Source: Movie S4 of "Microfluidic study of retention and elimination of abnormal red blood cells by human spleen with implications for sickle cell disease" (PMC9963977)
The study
The authors build an oxygen-controlled spleen-on-a-chip to study how red blood cells (RBCs) are held back by the narrow inter-endothelial slits of the human spleen (S-Chip) and taken up by macrophages (M-Chip), comparing RBCs from healthy people and from people with homozygous sickle cell disease (SS RBCs) at different oxygen levels.

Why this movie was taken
It is an S-Chip experiment on a change of oxygen. SS RBCs, diluted to 10% hematocrit, are driven by gravity (about 3 kPa) through a channel with a curved row of 32 micro-slits, each 3 µm wide, 5 µm deep and 15 µm long. Oxygen is set through a gas channel in the layer above. The cells were first deoxygenated (hypoxia, 2% O2) until all slits were blocked, then reoxygenated. Single greyscale microscope view, no fluorescent marker; the upstream side appears to be on the left. No clock or scale bar is visible in the frames supplied; playback is sped up 4×.

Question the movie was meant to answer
What happens to the SS RBCs, and to their passage through the slits, when oxygen is changed after blockage?

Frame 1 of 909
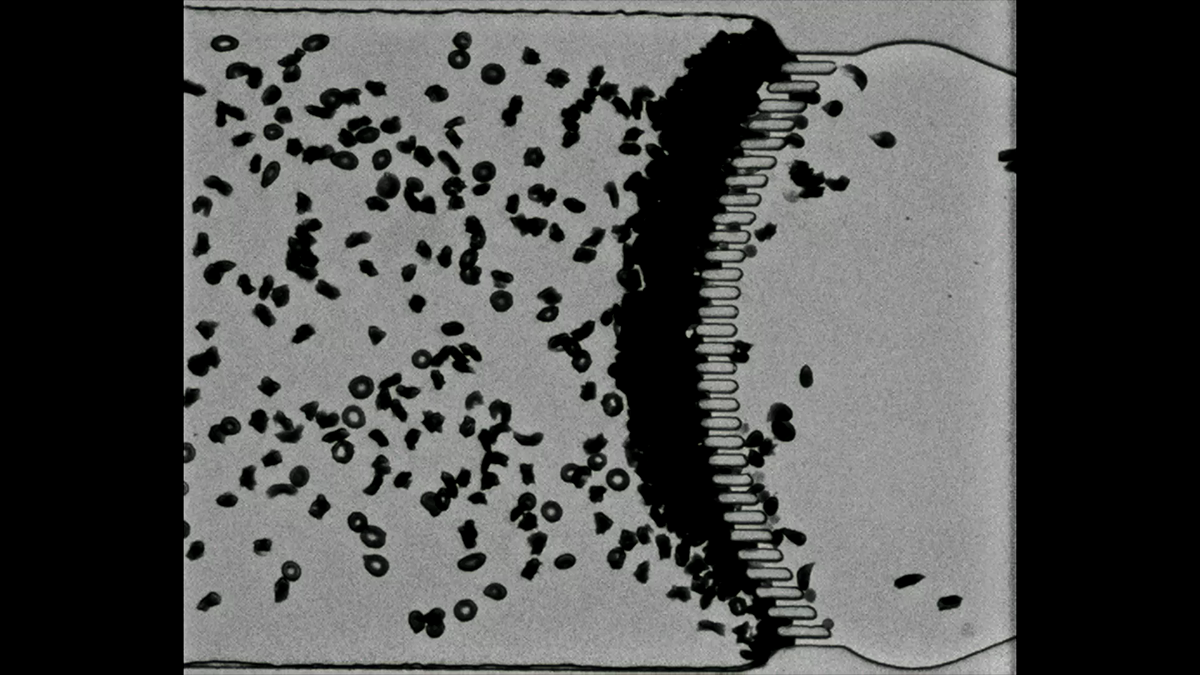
The system is a bed of red blood cells from a person with homozygous sickle cell disease, pressed against an artificial version of the spleen's inter-endothelial slits. In the spleen, a healthy red cell crosses such a slit by folding its slack membrane and fluid haemoglobin through a gap narrower than itself, so the slit tests deformability. Sickle haemoglobin (HbS) fails this test when it loses oxygen: deoxygenated HbS polymerises into stiff fibres that distort the cell and solidify its interior. Oxygen binding favours melting of those fibres, so the experiment asks whether reoxygenation softens retained cells enough to reopen the slits.

The system is now in its hypoxic, obstructed state. Most free upstream cells are dense, angular, spiky or crescent-shaped, as expected if HbS has polymerised, while a minority remain smooth discs with pale centres, probably cells with less polymer, perhaps because they hold more fetal haemoglobin or less concentrated HbS. Retained cells have piled into a layer many cells deep along the whole slit row, so stiff cells at the slit mouths are probably holding back softer ones behind them. Only scattered cells lie downstream, several near the slit exits; one frame cannot show whether any are still moving.

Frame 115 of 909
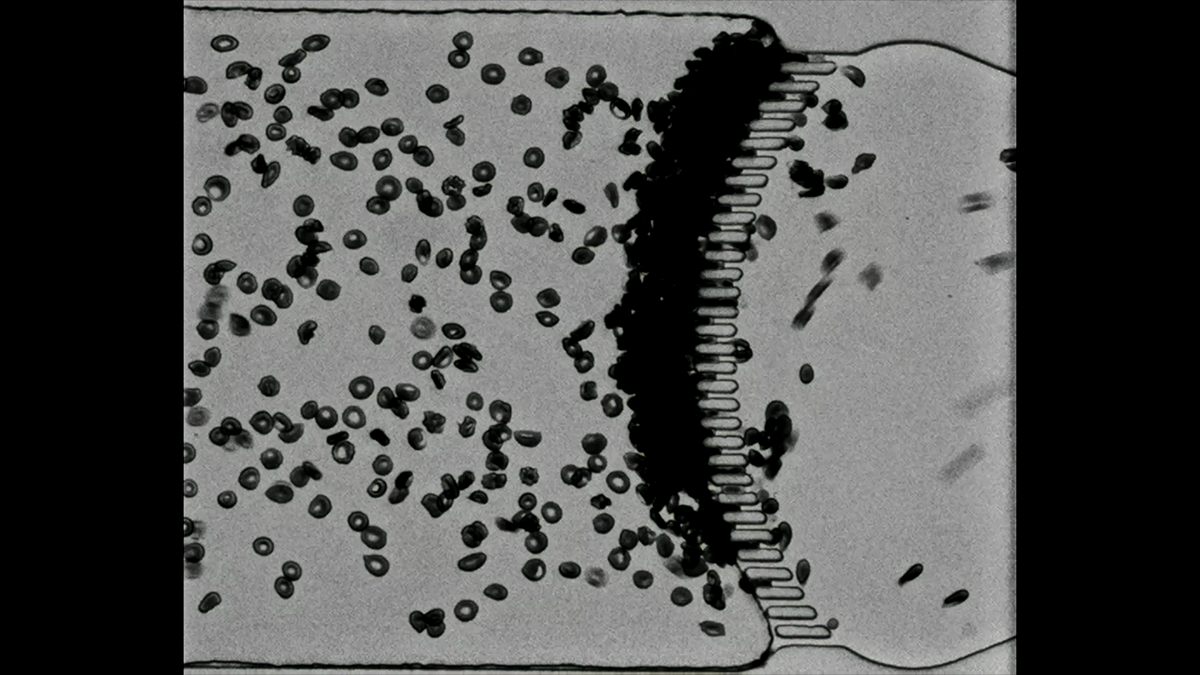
Reoxygenation has now reached the cells, and their HbS polymer is probably melting. Cells barely moved or changed shape until about frame 75, consistent with a near-complete blockage; unsickling then spread quickly. Many spiky or crescent cells became smooth, paler discs or ovals without leaving their places on the channel floor, so the cells themselves unsickled rather than being replaced by fresh ones. A few stay crenated or angular, probably through leftover polymer or lasting membrane damage.

Passage recovers next, in two ways. From about frame 85 single cells, then small groups, emerge beyond the upper and middle slits while the pile in front of them is still many cells thick, so some softened cells at those mouths can squeeze through before the plug visibly thins. The pile itself first gives way at the lower end of the row, where it was thinnest: the last few slits are now clear and neighbouring cells are loosening. The middle and upper pile still holds, probably because its cells are jammed together or oxygen reaches them later; these frames cannot separate the two.

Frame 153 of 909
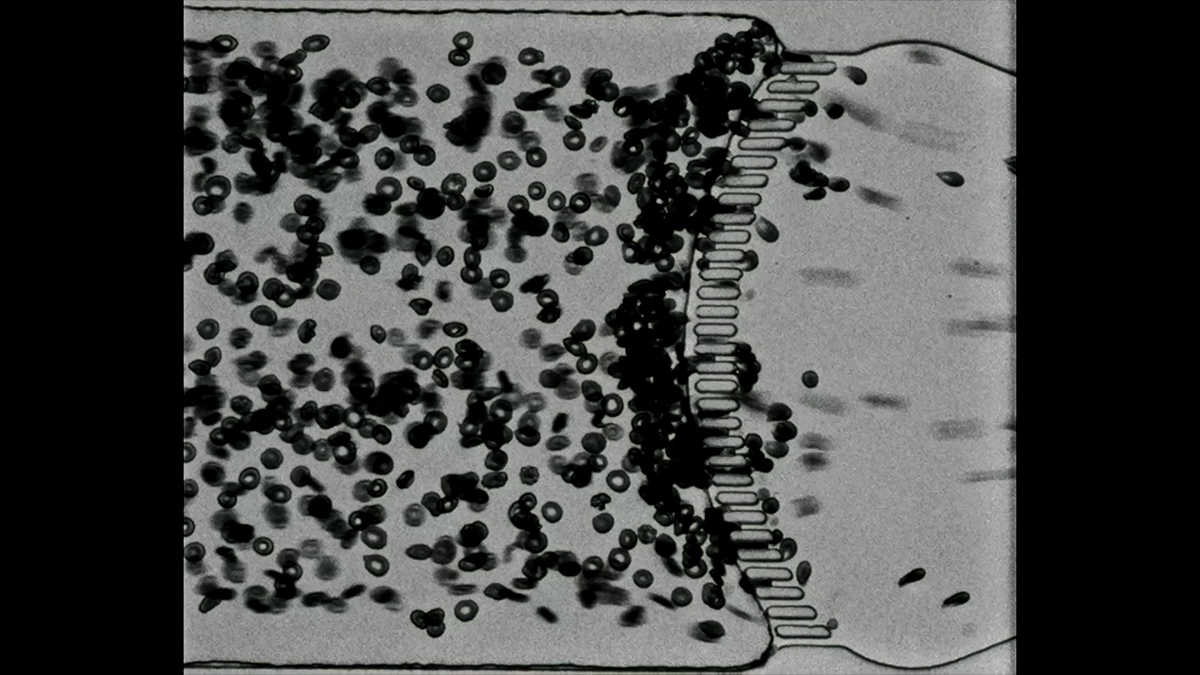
Unblocking now involves the whole slit row, as softened cells drain through the slits and the jam comes apart. An early burst of cells emerges beyond the upper and middle slits while the pile splits near its middle, so pile thickness alone did not set where it would fail. The pile then empties mainly from its slit side: a clear strip opens at the mouths while the outer edge stays nearly in place. Cells at the mouths are squeezed hardest by the pressure drop, so they probably pass once their HbS melts. Those left behind may be stuck to the floor or each other.

Each reopened slit lowers the total resistance, which probably explains why blurred, moving cells now crowd in from upstream and streaks leave from many slits. Many floor cells keep their places despite this flow, suggesting adhesion, and a few remain crenated. Clusters also cling near some exits, so passage has recovered widely but not completely.

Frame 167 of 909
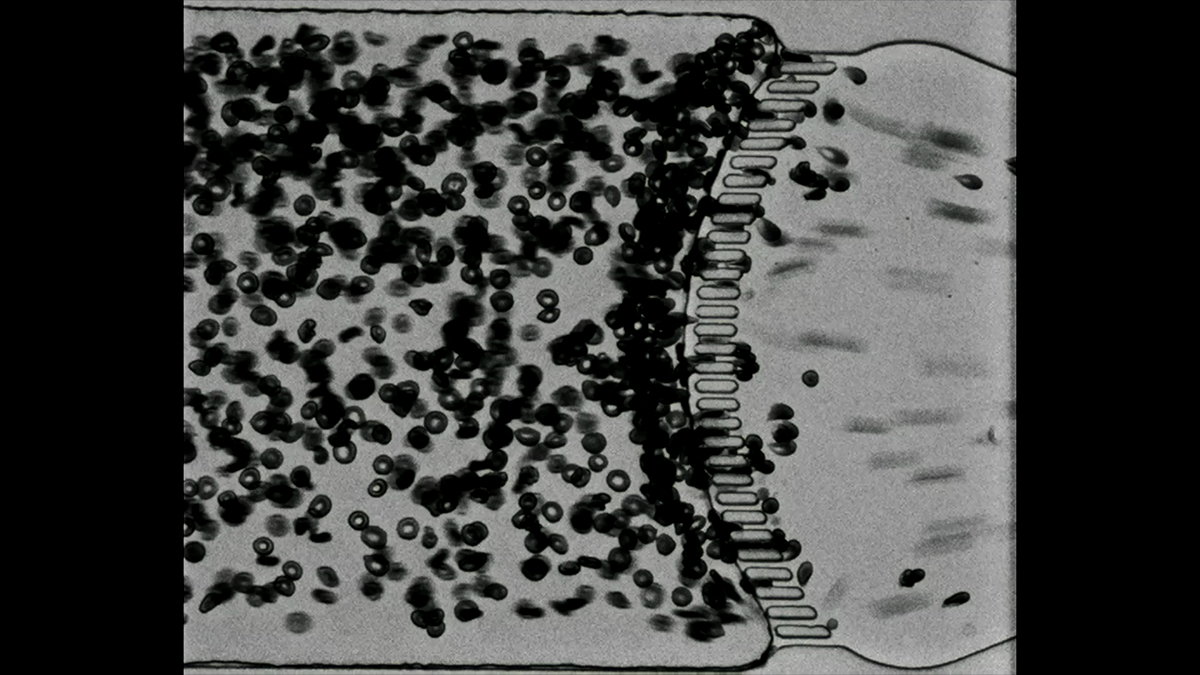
The system has moved from breaking the jam to carrying flow: reoxygenated cells now cross many slits while fresh suspension replaces them. More streaks leave the upper, middle and lower slits, as expected if melted HbS lets cells fold and pass quickly. Upstream, blurred cells crowd in much more densely, and the in-focus arrivals are mostly smooth discs, although blur hides the shape of the fastest ones.

The pile does not simply shrink. Incoming cells partly refill the break near its middle and thicken its upper part, so delivery locally keeps pace with drainage. This looks like queueing rather than renewed sickling, because downstream traffic rises at the same time.

A resistant minority persists. Individual floor cells, including an angular one, keep their places as others pass, and clusters remain at several exits. Dark cells also occupy a few slits, but whether they are crossing or stuck is unclear. Adhesion or lasting membrane stiffness could explain the holdouts.

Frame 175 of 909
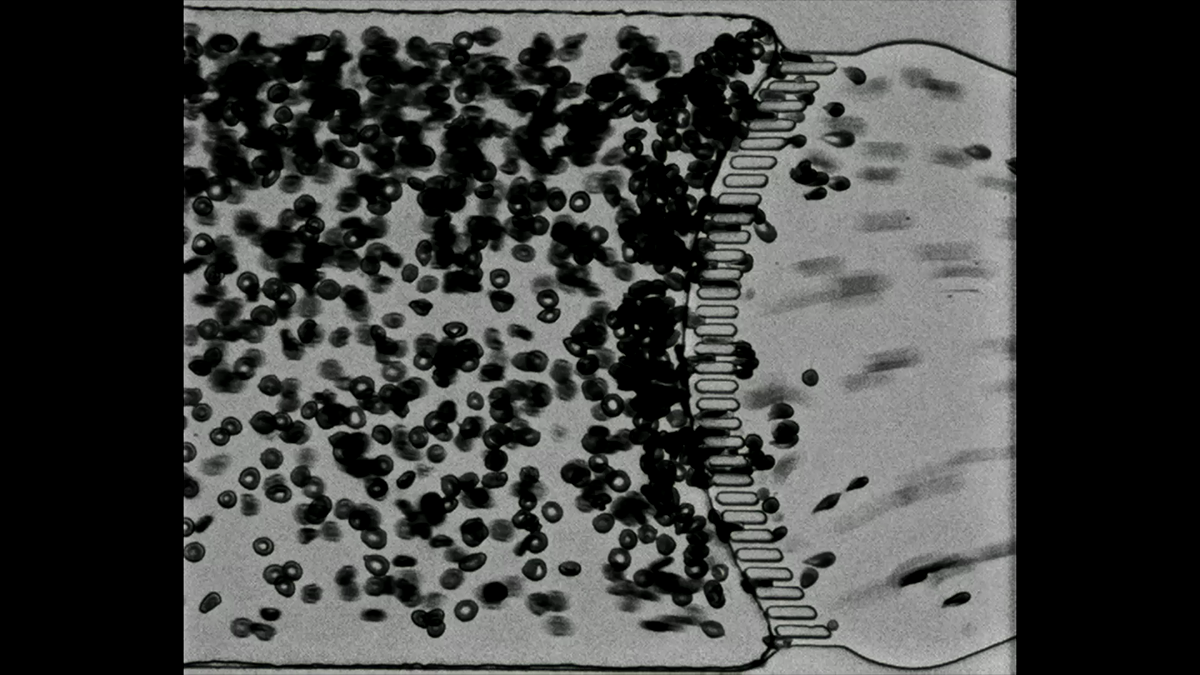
The reoxygenated cells are in brisk turnover: most free upstream cells have been replaced, and streaks still fan out from upper, middle and lower slits. The pile thins again at its central break but packs more densely near the top, so it behaves like a queue, with local inflow and drainage shifting the balance. Arriving in-focus cells are mostly smooth discs or ovals, which argues against renewed sickling.

Part of the earlier uncertainty about dark cells in slits is now resolved. In the lower row, cells filling one slit and clustered at its exit have largely gone, so that blockage was temporary. Slits in the upper-middle row remain occupied.

Beyond the lower slits, newly seen teardrop and spindle-shaped cells are sharp amid the streaks, so they are slow or briefly held. Flow is probably stretching softened cells attached at one end, although residual sickle shape is possible. The angular floor cell and several exit clusters have not moved, consistent with adhesion.

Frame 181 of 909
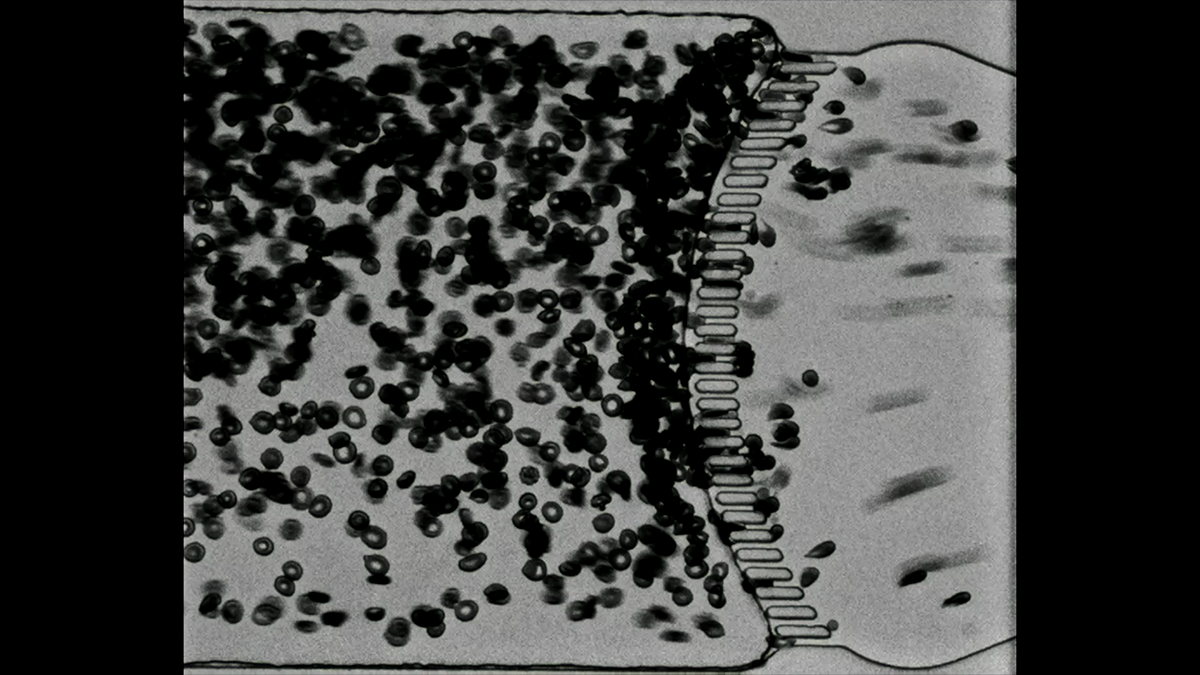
Supply of reoxygenated cells now appears to outpace drainage locally, so the queue rebuilds even though the slits still conduct. Arriving cells have closed the break near the middle of the pile, joining its halves into a nearly continuous band, and upstream cells crowd much more densely in the upper half than the lower. Streaks still leave several slits and most in-focus arrivals are smooth discs or ovals, so crowding is a better explanation than renewed sickling.

Retention at individual slits is still changing: dark cells in one upper-middle slit have largely cleared while a neighbour now looks occupied, which suggests slow passage there rather than permanent plugging.

Downstream, the paired spindle cells have gone, so their hold was brief. Other teardrop cells persist with small shifts, as expected if flow swings them on an attachment. A crenated upstream cell, partly hidden by traffic before, has kept its place, as have smooth neighbours; adhesion is therefore probably not confined to misshapen cells.

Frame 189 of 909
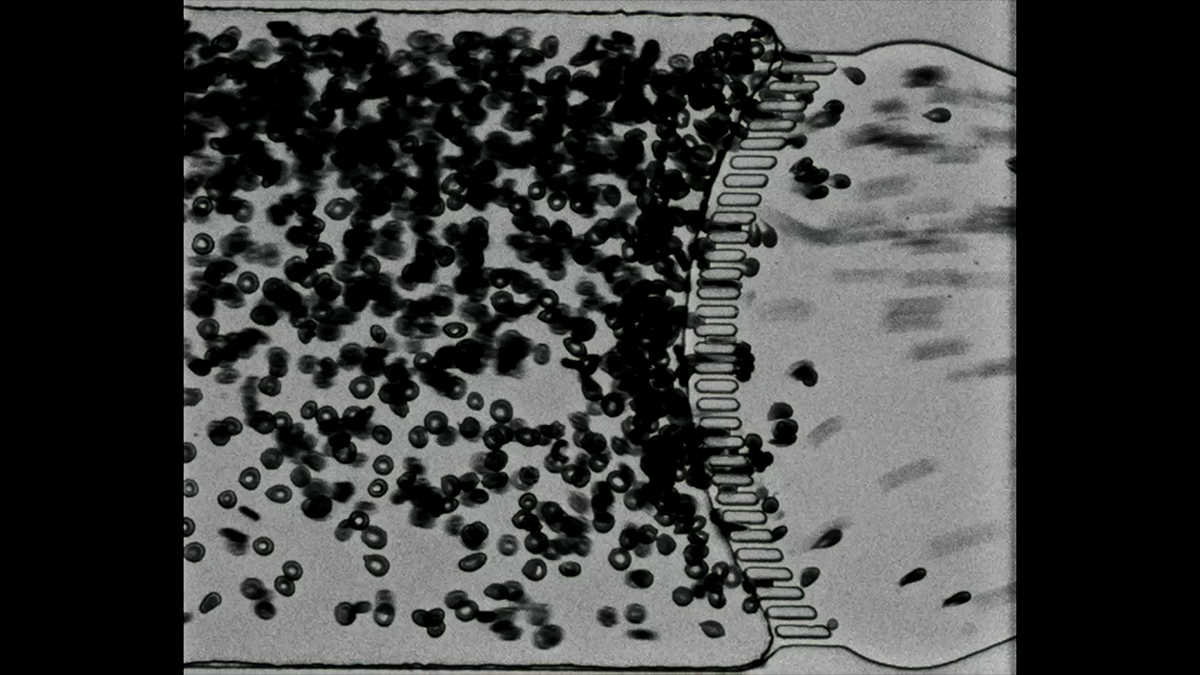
The reoxygenated system keeps conducting under a slightly heavier load: upstream supply is denser, especially toward the upper slits, and streaks fan out clearly from upper and middle exits. Passage has at least held up as cells crowd in, which supports queueing over renewed closure, although one moment to the next varies too much to call it a rise. The remaining pile is uneven, with a thick middle and lower-middle portion but more separable cells near the upper slits.

Most in-focus arrivals are smooth discs or ovals, but a few newly arrived cells are notched, spiky or rod-like. They probably carry leftover polymer or permanent membrane damage, as irreversibly sickled cells do, although an edge-on disc can also look like a rod.

Holding persists on both sides. Several discs and the crenated cell keep their exact places as others pass. Downstream, cell clusters still cling to exits, and a lone cell beyond the middle slits has gained company, probably by catching a passing cell. The middle slit behind one such cluster still looks filled, so its passage remains slow or plugged.

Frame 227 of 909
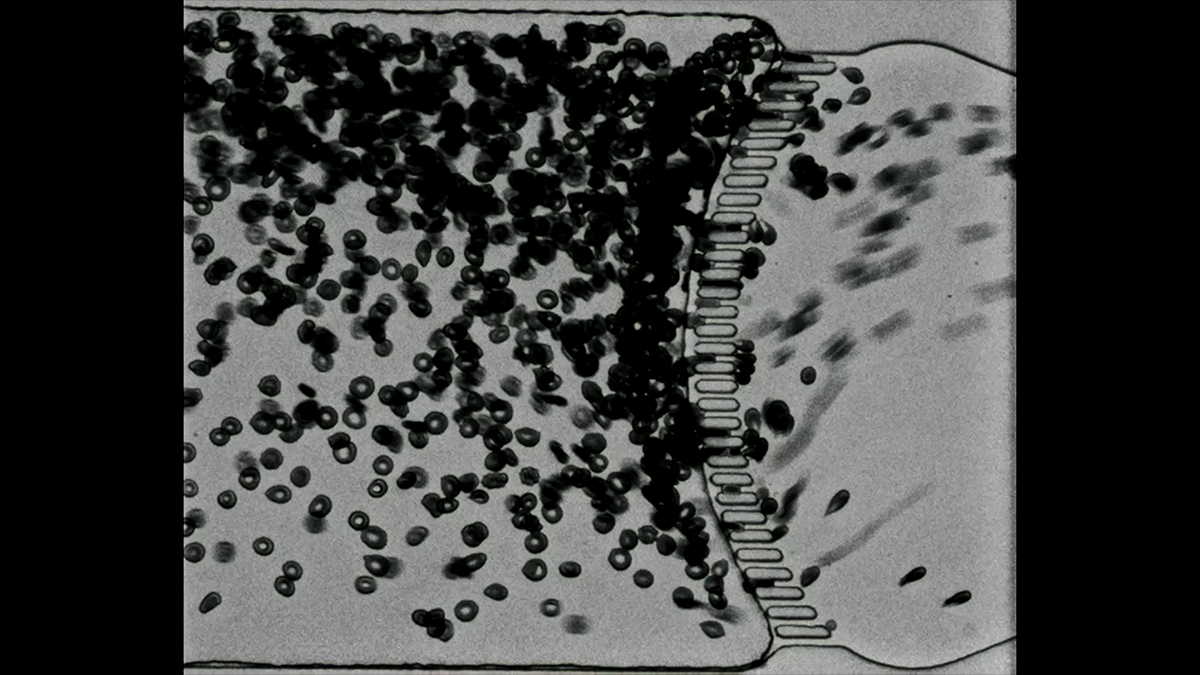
The reoxygenated cells keep crossing the slits while the suspension behind them thins out, so drainage now slightly outpaces supply. Upstream cells cover about 46% of the channel instead of 55%, with the lower part clearing most, yet discs stay packed in a nearly continuous band behind the upper and middle slits. That band leaves a narrow clear strip at some upper-middle mouths, so cells there seem held by their neighbours rather than by the slits themselves. Free cells upstream look sharper and those downstream leave mostly shorter blurs, suggesting slower movement, probably because the packed band adds resistance. Renewed sickling is unlikely, since most resolvable cells are smooth discs; a few spiky or rod-like cells recur.

Traffic from the lower-middle slits now runs obliquely toward the upper side downstream, perhaps because outflow is shared differently among the slits.

Holding remains selective. Two lower spindle cells and many upstream discs have not moved, while an upper teardrop left and the lone cell beyond the middle slits lost its companion, so that contact was brief. The upper exit cluster looks denser, probably from catching passing cells.

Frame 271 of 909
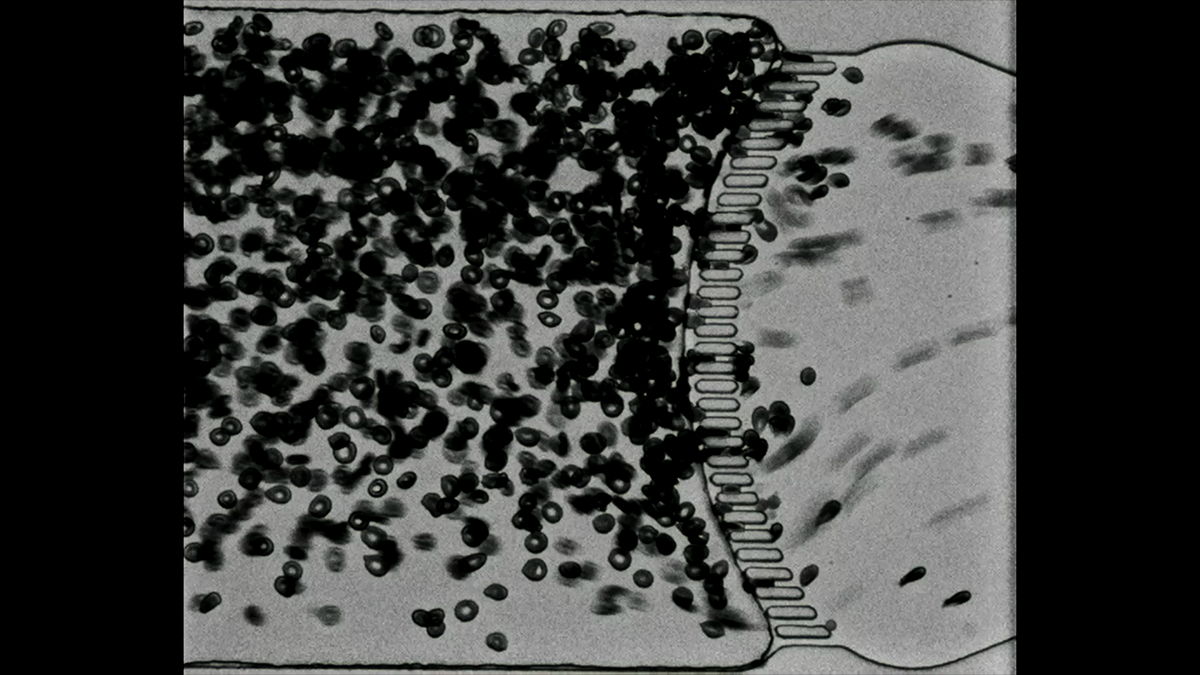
The reoxygenated cells are still queueing, but the crowd now spreads across the channel instead of piling up only behind the upper slits. Upstream density changed little at first, then blurred, moving cells filled the middle and part of the lower half. This could be a denser batch of suspension, or cells accumulating while plasma slips through the slits more easily. The returning blur suggests upstream motion has picked up, so the slowdown suggested earlier was temporary.

The slits still conduct. The upper band has loosened into separable cells with gaps, while lower-middle slits send out a curving stream of cells. Because most resolvable arrivals are smooth discs or ovals, their HbS probably remains largely unpolymerised.

Holding is partly reversible: the compact cluster beyond the upper slits has broken into looser cells, probably under flow, so its contacts were weak. Yet the crenated upstream cell stayed visible in place for most of the interval, and the two lower spindle cells, the lone downstream cell and several exit clusters persist, consistent with firmer adhesion.

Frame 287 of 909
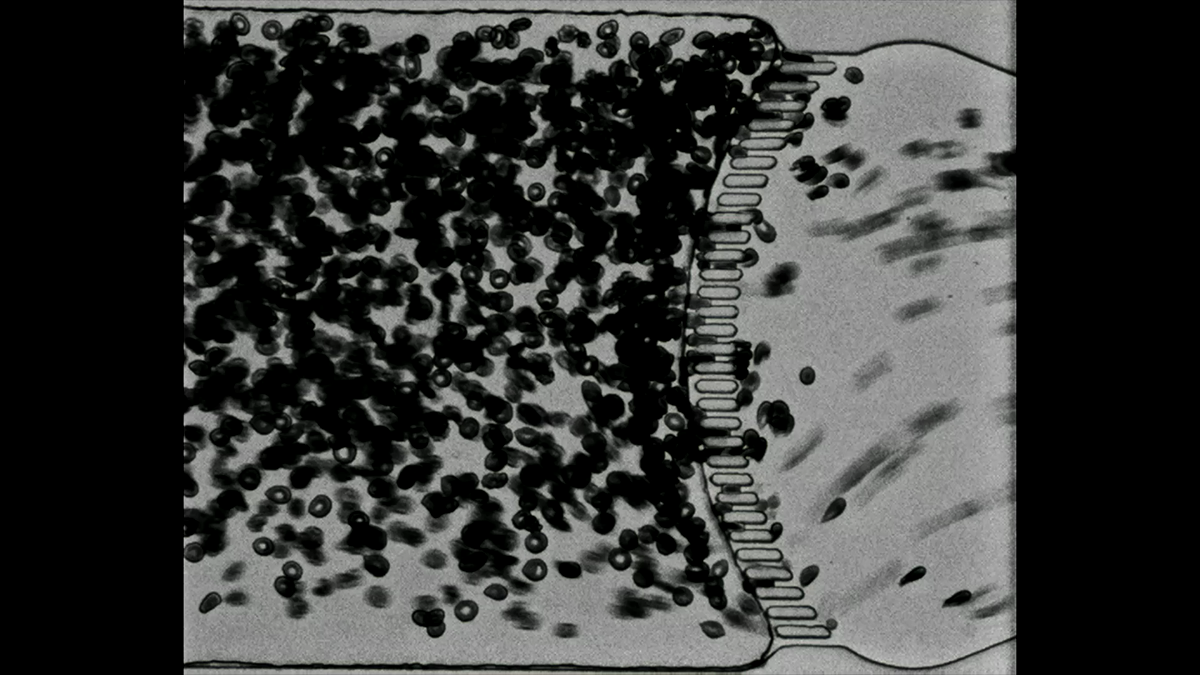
The reoxygenated cells are crossing the slits vigorously even as the queue behind them grows. Upstream crowding rises again and extends into the lower half, while the band at the upper and middle mouths stays thick. Downstream, traffic first picks up beyond the upper slits, and then long streaks fan out from both upper-middle and lower-middle exits. Longer blurs suggest faster cells, so added crowding has not choked the outflow; most resolvable arrivals are smooth discs or ovals, giving no sign of renewed sickling.

The cluster beyond the upper slits briefly darkens and then returns to a few separate cells, so it probably caught passing cells and released them quickly. One cell also appears to have left the lower-middle exit cluster, and a floor disc near the lower wall has gone. Firmer holding persists among several upstream discs, the spindle cells and the lone downstream cell, so attachment strength probably varies even among softened cells.

